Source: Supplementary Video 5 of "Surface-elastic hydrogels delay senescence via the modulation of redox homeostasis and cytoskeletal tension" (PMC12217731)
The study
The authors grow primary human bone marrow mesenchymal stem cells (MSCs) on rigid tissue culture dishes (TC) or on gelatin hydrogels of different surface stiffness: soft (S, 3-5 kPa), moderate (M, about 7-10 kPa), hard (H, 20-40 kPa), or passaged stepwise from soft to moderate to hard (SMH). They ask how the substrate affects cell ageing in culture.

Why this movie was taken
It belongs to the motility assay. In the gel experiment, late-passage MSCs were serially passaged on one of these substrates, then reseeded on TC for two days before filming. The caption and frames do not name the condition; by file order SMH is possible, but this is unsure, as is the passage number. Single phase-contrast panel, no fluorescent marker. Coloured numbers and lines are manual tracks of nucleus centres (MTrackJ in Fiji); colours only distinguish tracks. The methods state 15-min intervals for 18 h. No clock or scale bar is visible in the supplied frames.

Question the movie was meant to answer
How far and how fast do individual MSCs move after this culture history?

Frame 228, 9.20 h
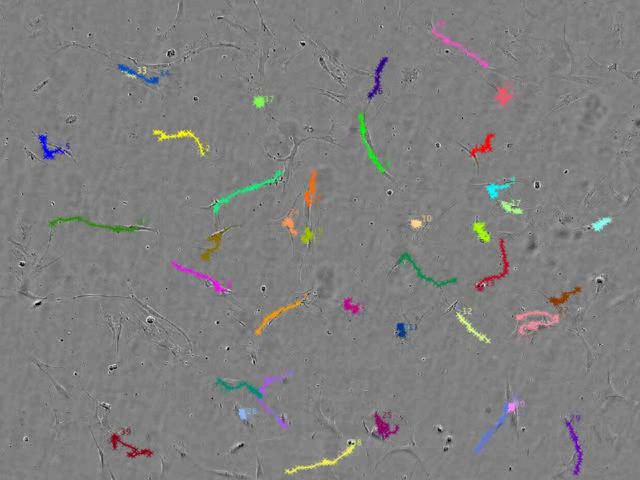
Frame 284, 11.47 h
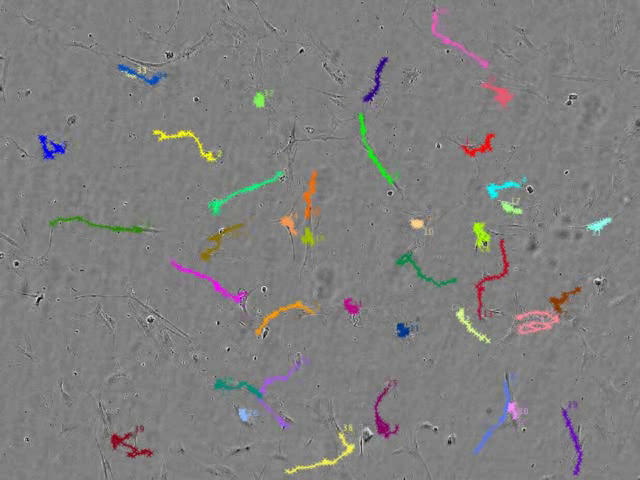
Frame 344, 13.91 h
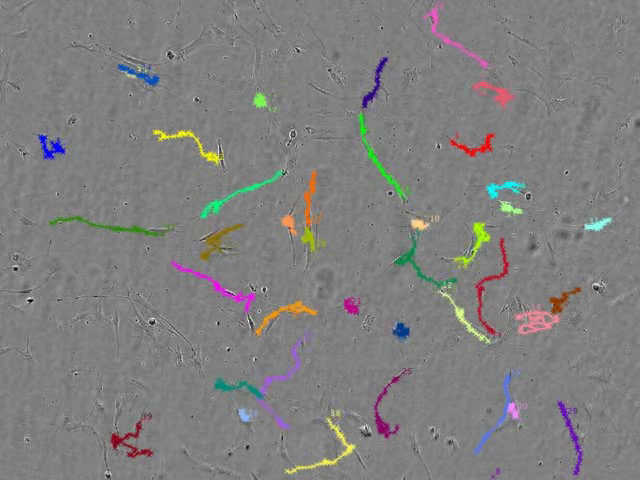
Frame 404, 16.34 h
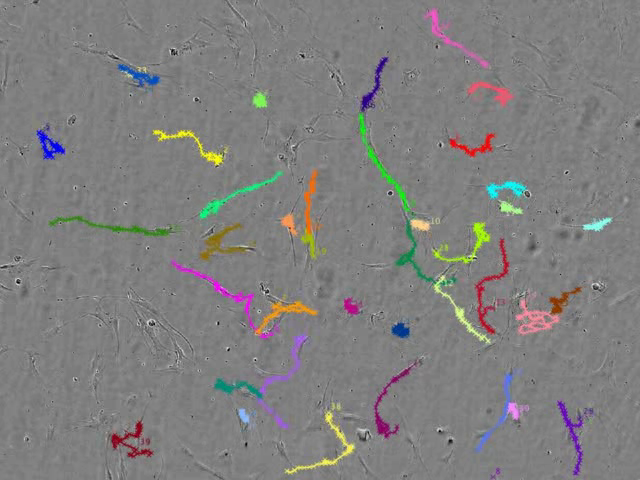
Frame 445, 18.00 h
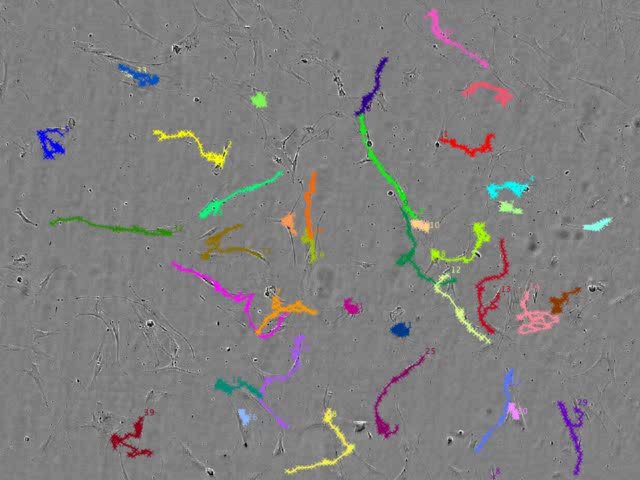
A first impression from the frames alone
Cell 9 may have divided at its hook, with only one daughter followed. Frames: cell 9 looks compact and bright-edged at about 9.8-10.3 h, then stays at the hook for about 3 h with more than one process visible. After its track leaves toward cell 10 (from about 13.5 h), an untracked spindle seems to lie beside the vacated hook from about 14.4-15.4 h and remains to the end, slowly moving away. I see no clear source for it among the neighbours. Inference: it could be a sister of cell 9, in which case the restart I described is post-mitotic dispersal. This would weaken my earlier statement that no numbered cell clearly divided. A previously hidden flat cell or an incoming neighbour is also possible.

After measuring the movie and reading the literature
A tracked stem cell divided; one daughter followed
Halfway through the film one tracked stem cell very probably rounded up and divided under its own drawn track. Only one of the two resulting cells stayed on the track, and the other crawled away unrecorded.

The decisive tests, seeing two nuclei or a furrow, cannot be made: the opaque green track covers the cell. What follows is about one event, cell 9.

Just before its stop, cell 9 is a thin spindle with a lower-left tail. Then the tail is pulled in and, for three images (about 9.9-10.4 h), a compact bright-rimmed body sits at the hook before re-spreading. It stays for about three hours as a lengthening body reaching towards cell 10. Between 13.5 and 14.0 h this body becomes two. The upper one carries the track past cell 10. The other slides out from under the drawn track, is a dark spindle at 14.5 h and crawls about 24 px left by the end.

Did it come from elsewhere? A kymograph shows both bodies moving outward with nothing entering first. A box lower left of the hook reads 12 at rest, 25 when the mother's own tail lies there and up to 59 when the spindle leaves; between rounding and exit it reads 10-21. A body as strong as the tail would have shown; a thinner one might not. An uncovered cell at (60,390) gives the template: round, two lobes, joined for about two hours, then two cells.

Some results weaken the case. Rim brightness stands out in only one image, and no dark core was seen as in uncovered rounded cells. Of five uncovered roundings in this movie only one gives an unmistakable pair, three are ambiguous and one shows no pair. Rounding alone is therefore poor proof; the claim rests on one body becoming two. A track swap or a hidden flat cell remains possible. I put division at about 0.83.

Other numbered cells also round up: two more in this movie and four in three of the four other movies; Video 2 could not be tested. Of those four, only Video 3 cell 2 clearly gives a second, unnumbered body; two are probable and one ambiguous.

The paper's motility figures (5, 6, S18) and the passages read give no division event and no rule for dividing cells. Dispersal of newborn mesenchymal cells is known from skin explants, and marrow stromal lineages have been tracked at the same interval. This is most likely an ordinary division that corrects the reading of one track. Whether such events change the motility averages was not tested.

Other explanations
(a) A neighbour walked in: about 0.04. No band enters before the spindle leaves; the tail box would have shown a body as strong as the mother's tail or the spindle, but its 14-21 at k49-k58 leaves room for something thinner. (b) A flat cell already hidden at the hook: about 0.06. Nothing resolves there before cell 9 arrives, but very flat cells can be missed. It would not explain the joined body. (c) Track swap without division, cell 9 leaving left and the track moved to a process of cell 10 or 3: about 0.06. Against: the upper body has a dark core apart from cell 3's tip at k56-k60 and moves past cell 10; cell 10's processes lie beside it. (d) Rounding without division, then fragmentation: about 0.01; both pieces persist and crawl. (e) Repeated frames or encoding: rejected, the sequence covers more than 20 distinct images.

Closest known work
Nearest: PMC10553821 (passages read): newborn embryonic skin mesenchymal cells separate at mitosis, often pause briefly, then migrate fast for about 180 min. Same: mesenchymal daughters disperse after division. Different: mouse and chick skin explants with population statistics; here one human marrow cell in 2D with about 3 h before separation. PMC6447157 (passages read): 15-min phase-contrast lineage tracking of marrow stromal cells with each daughter given an identity; the step missing here. PMC7614879 (passages read): MCF10A daughters re-spread into the mother's footprint along retraction fibres. PMC12429040 (passages read): MSC tracking pipeline; nothing on dispersal in the passages. PMC12191188 (abstract only): MSC cytokinesis in suspension. Left as new: only the re-reading of this one track.

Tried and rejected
A strict brightness threshold for rounded cells returned nothing until k72, even where divisions are visible, so its null was discarded. A transient-texture detector finds plain divisions but also much debris, and cell 9 is not among its top 22 in this movie; it was added by hand. Pixel counts at the hook were weak. The wide sector measure was insensitive to thin processes and was replaced by a tail box that detects the mother's tail. Track positions from newly green pixels were noisy, so no speed is given. Drift came out exactly zero for all movies, probably locked by static overlay or compression, and is not relied on; fixed debris stays in place by eye. No scale bar, so no micrometres.

